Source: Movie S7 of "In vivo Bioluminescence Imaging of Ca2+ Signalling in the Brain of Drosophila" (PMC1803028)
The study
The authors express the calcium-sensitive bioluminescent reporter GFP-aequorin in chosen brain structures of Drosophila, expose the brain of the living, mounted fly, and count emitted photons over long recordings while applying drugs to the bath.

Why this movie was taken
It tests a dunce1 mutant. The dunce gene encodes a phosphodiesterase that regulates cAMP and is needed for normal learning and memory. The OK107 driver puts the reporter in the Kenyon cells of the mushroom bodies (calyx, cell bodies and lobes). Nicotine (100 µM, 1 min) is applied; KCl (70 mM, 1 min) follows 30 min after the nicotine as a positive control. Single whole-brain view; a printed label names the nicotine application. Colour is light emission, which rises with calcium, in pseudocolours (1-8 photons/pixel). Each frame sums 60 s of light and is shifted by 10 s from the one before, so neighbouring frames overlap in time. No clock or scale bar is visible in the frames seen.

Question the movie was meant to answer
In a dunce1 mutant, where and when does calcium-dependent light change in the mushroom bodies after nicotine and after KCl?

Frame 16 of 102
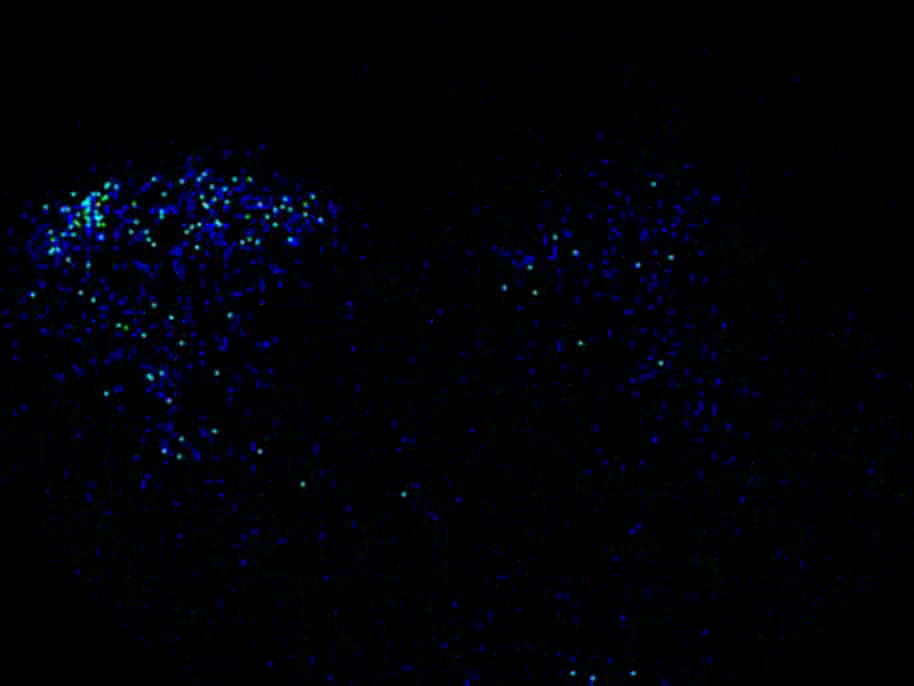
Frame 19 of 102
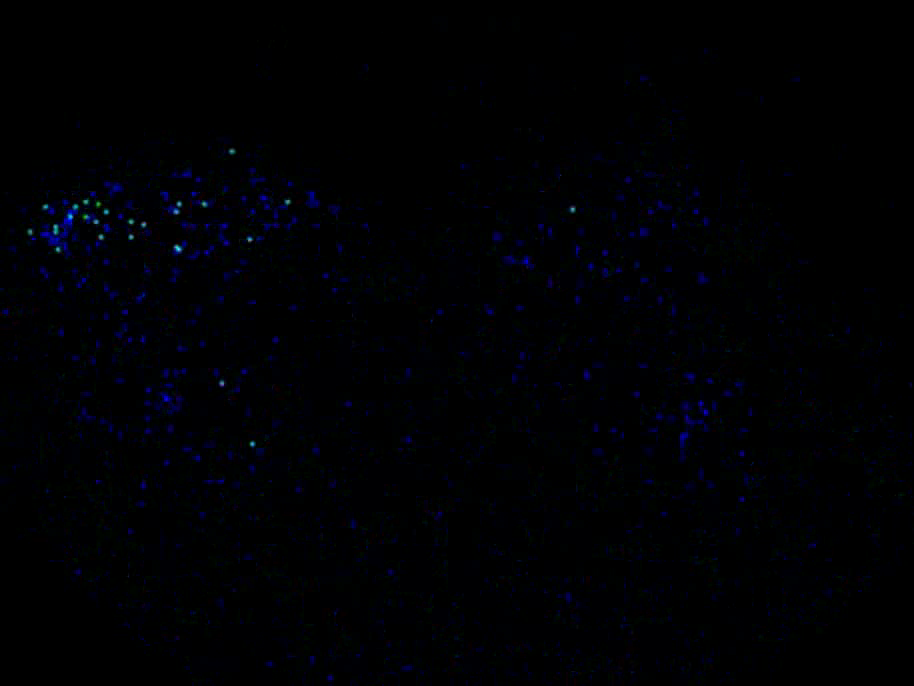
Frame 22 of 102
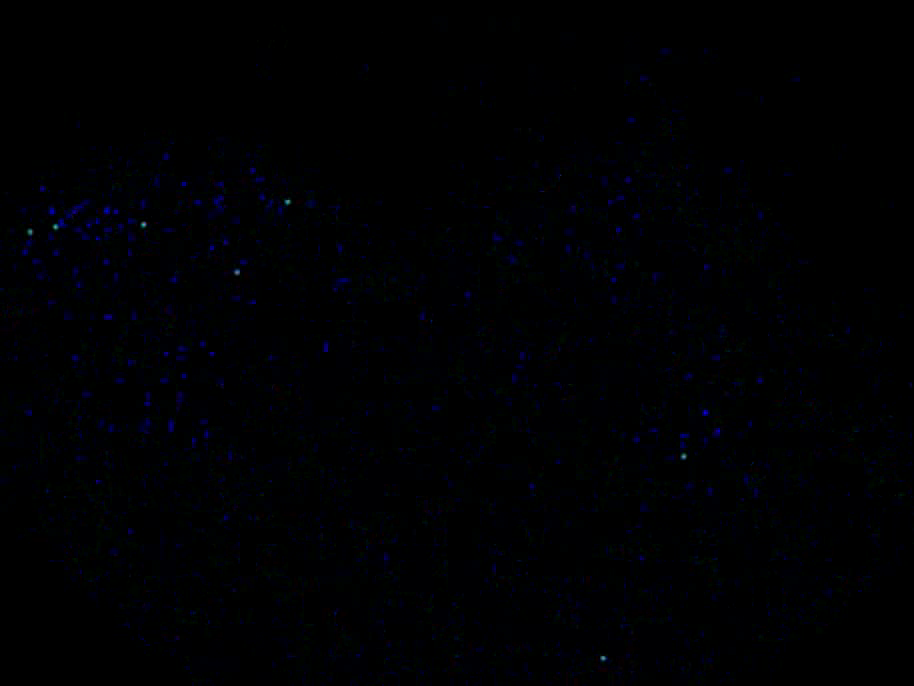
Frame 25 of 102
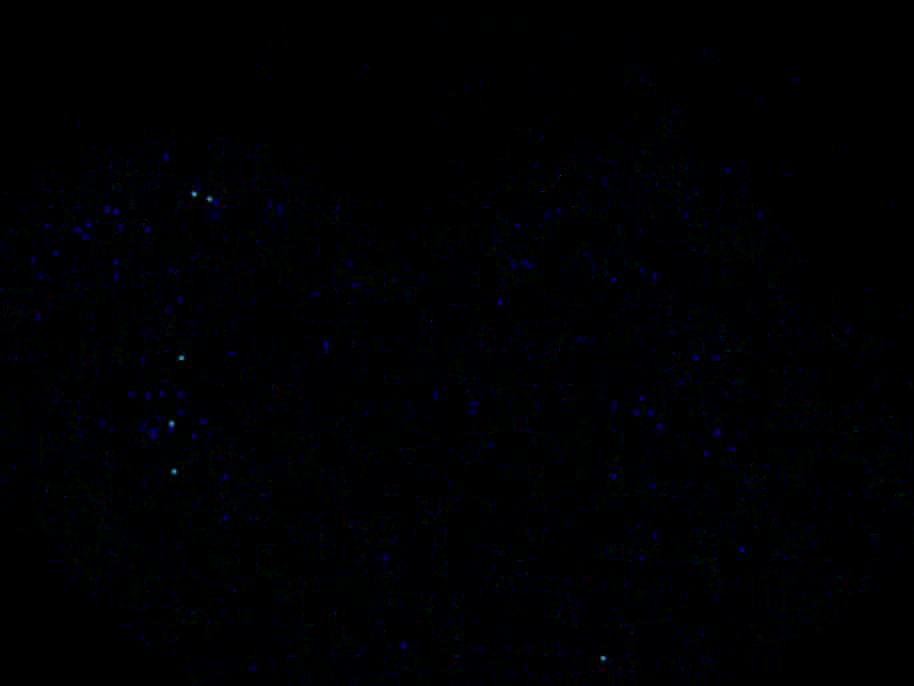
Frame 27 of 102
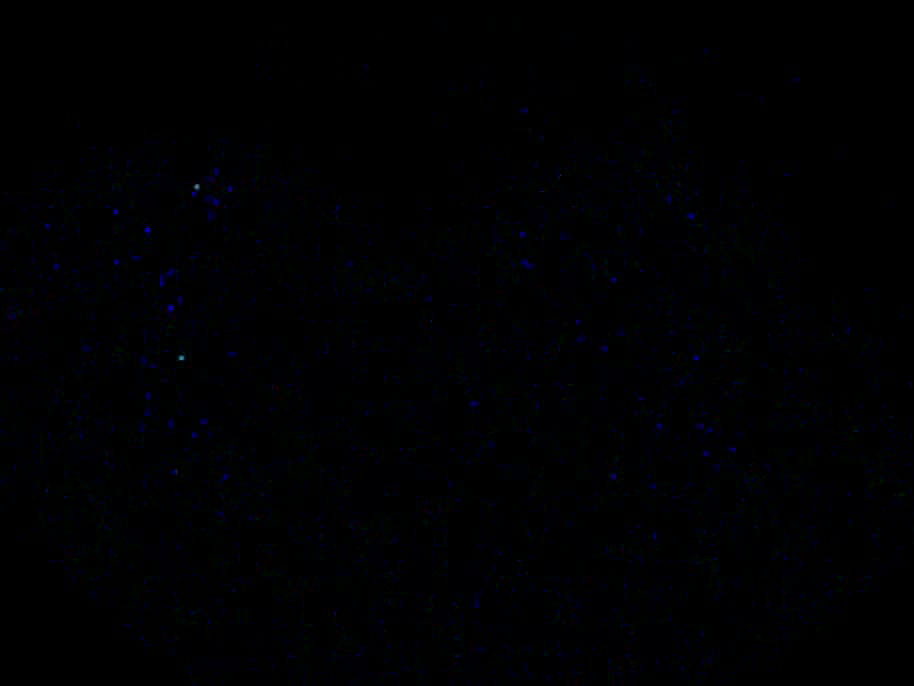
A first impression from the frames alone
No delayed lobe response follows the first nicotine transient in this dunce1 fly, although the lobes can respond. Frames: the nicotine response decays to near darkness by frame 27, and my earlier viewing found no second wave through frame 80. KCl (label frames 81-86) then lights vertical and medial lobes on both sides, so usable aequorin and a route for calcium entry were present there. Study context: Movie S4 (nicotine without this mutation) shows a delayed lobe response, and Movie S6 suggests it needs the thapsigargin-sensitive store. Inference: altered cAMP may uncouple the first calyx transient from a slower store-dependent event in the axons. Part of the wait seems to be cut (13 min at this spacing against the stated 30 min), and this is one fly.

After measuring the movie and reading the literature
Memory-mutant fly lacks the late nicotine echo
In the one learning-mutant (dunce1) fly shown, the mushroom-body lobes show no late wave after the first nicotine response, although potassium can still light them; the source paper itself reports this loss or reduction.

What could not be tested comes first. There is one dunce1 fly (1 of 1), no rescue, no raw photon counts and no test of the calcium stores. The movie shows about 13 of the stated 30 minutes, and many frames from 64 to 80 exactly repeat the one before. Nothing here tests a cause.

Nicotine normally makes fly mushroom bodies glow twice: a first flash strongest at the calyx and cell bodies, then a slow wave in the lobes. All 3 of 3 opened nicotine movies without mutation or blocker show that wave (S4 measured; S5A and S5B seen). The dunce1 movie does not. In regions drawn from the KCl response, the lit share of the medial lobes falls from 714 per 1000 pixels at the nicotine peak to below 1 in frames 27-80, then reaches 876 with KCl. The reporter and the lobes were therefore still working. The same kind of measure gives a late wave 1.9 times the first peak in S4, which survives stricter colour cut-offs, and about a fifth of the first peak in thapsigargin Movie S6.

Some measurements qualify this. A right-hand spot at the lobe base holds 0.97 of its lit area from frame 16 to 20, where most places keep a quarter. In non-overlapping minutes it only fades: 826, 375, 135, 0. It is a slow tail, perhaps an aborted start, and I do not claim it. A wave mostly of single photons per pixel, or a weak one arriving very late, as in the 28.5% class of the paper's dunce1 traces, could also have been missed.

The source paper already reports the finding. The late response is reduced by about half in dunce1, the legend of this movie adds 'in some cases, absent', and KCl is the stated control. Figure 4 plots the reduction and shows dunce1 flies ranging from a clear late wave to nearly none, the nearly flat class being 38%. This movie is a strong example, not a general loss.

The first reader's mechanism, altered cAMP uncoupling the first response from axonal stores, stays inference. A later paper makes dnc1 a doubtful proxy for raised cAMP: dnc1 shrank the first nicotine response, while mushroom-body dunce RNAi and IBMX enlarged it, and its authors suspected developmental defects (PMC4596083). It measured the first response, so it does not decide the delayed one.

Conclusion: the observation is confirmed for this one fly within the display's limits, preserved responsiveness is supported, and the mechanism is untested. Mushroom-body dunce knockdown and rescue, scored for the late wave in raw photon counts, would decide it.

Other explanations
1. Raised cAMP uncouples the first transient from store release (first reader). For: dunce encodes a cAMP phosphodiesterase; thapsigargin (S6, 1 fly) also shrinks the late wave. Against: no rescue or store test; RNAi and IBMX change the first response in the opposite direction to dnc1. About 20%.
2. Ordinary fly-to-fly variation accounts for this fly's silence. For: dunce1 traces run from large to nearly flat. Against: group means differ (P<0.01, 16 recordings in 11 flies, one-tailed t test) and 3 of 3 unmutated movies have the wave. About 25%.
3. Display floor, repeated frames and cutting hide a wave. For: 13 of 30 min shown, many repeats, and the 28.5% trace class in Fig 4C peaks late, near 750 s, ending near 1000 s, so a weak late wave of that kind could fall in the poorly shown or cut part. Against: S4's wave survives stricter cut-offs, and the paper's control mean delay is 8 min. About 5% for an S4-like wave; perhaps 15% for a weak late one.
4. Reporter used up or lobes dead. Against: KCl lights medial lobes above the nicotine peak (876 against 714). Under 3%.
Rivals 1 and 2 concern cause; 3 and 4 concern the observation. Percentages are my judgement.

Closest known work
Nearest: PMC1803028 (source, opened). Same genotype, stimulus, movie and conclusion, with population numbers. Left as new: nothing of substance, only the measured ratios and the display and time limits.
PMC4596083 (opened, passages around search words only): same method and driver, nicotine; dnc1 n=14, first response reduced in calyx and medial lobe, opposite to dnc RNAi and IBMX. I found no test of the delayed wave in the passages read.
PMC3226658 (search result only, not opened): calcium stores in olfactory receptor axons; different cells.

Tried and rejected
Rejected: reporter exhaustion (KCl response); display floor hiding an S4-sized wave (stricter cut-offs); late flicker as a lobe wave (it sits mainly by the right calyx). Aborted wave at the lobe base: slower decay than most boxes (rank 14 of 629) but no rise in independent windows, so not claimed. KCl lobe-first order: seen in S7 and already pictured in Fig 1C; not clearly seen in S1 by viewing, so it goes no further. Searches for later work on the delayed response found no test of it in dunce.

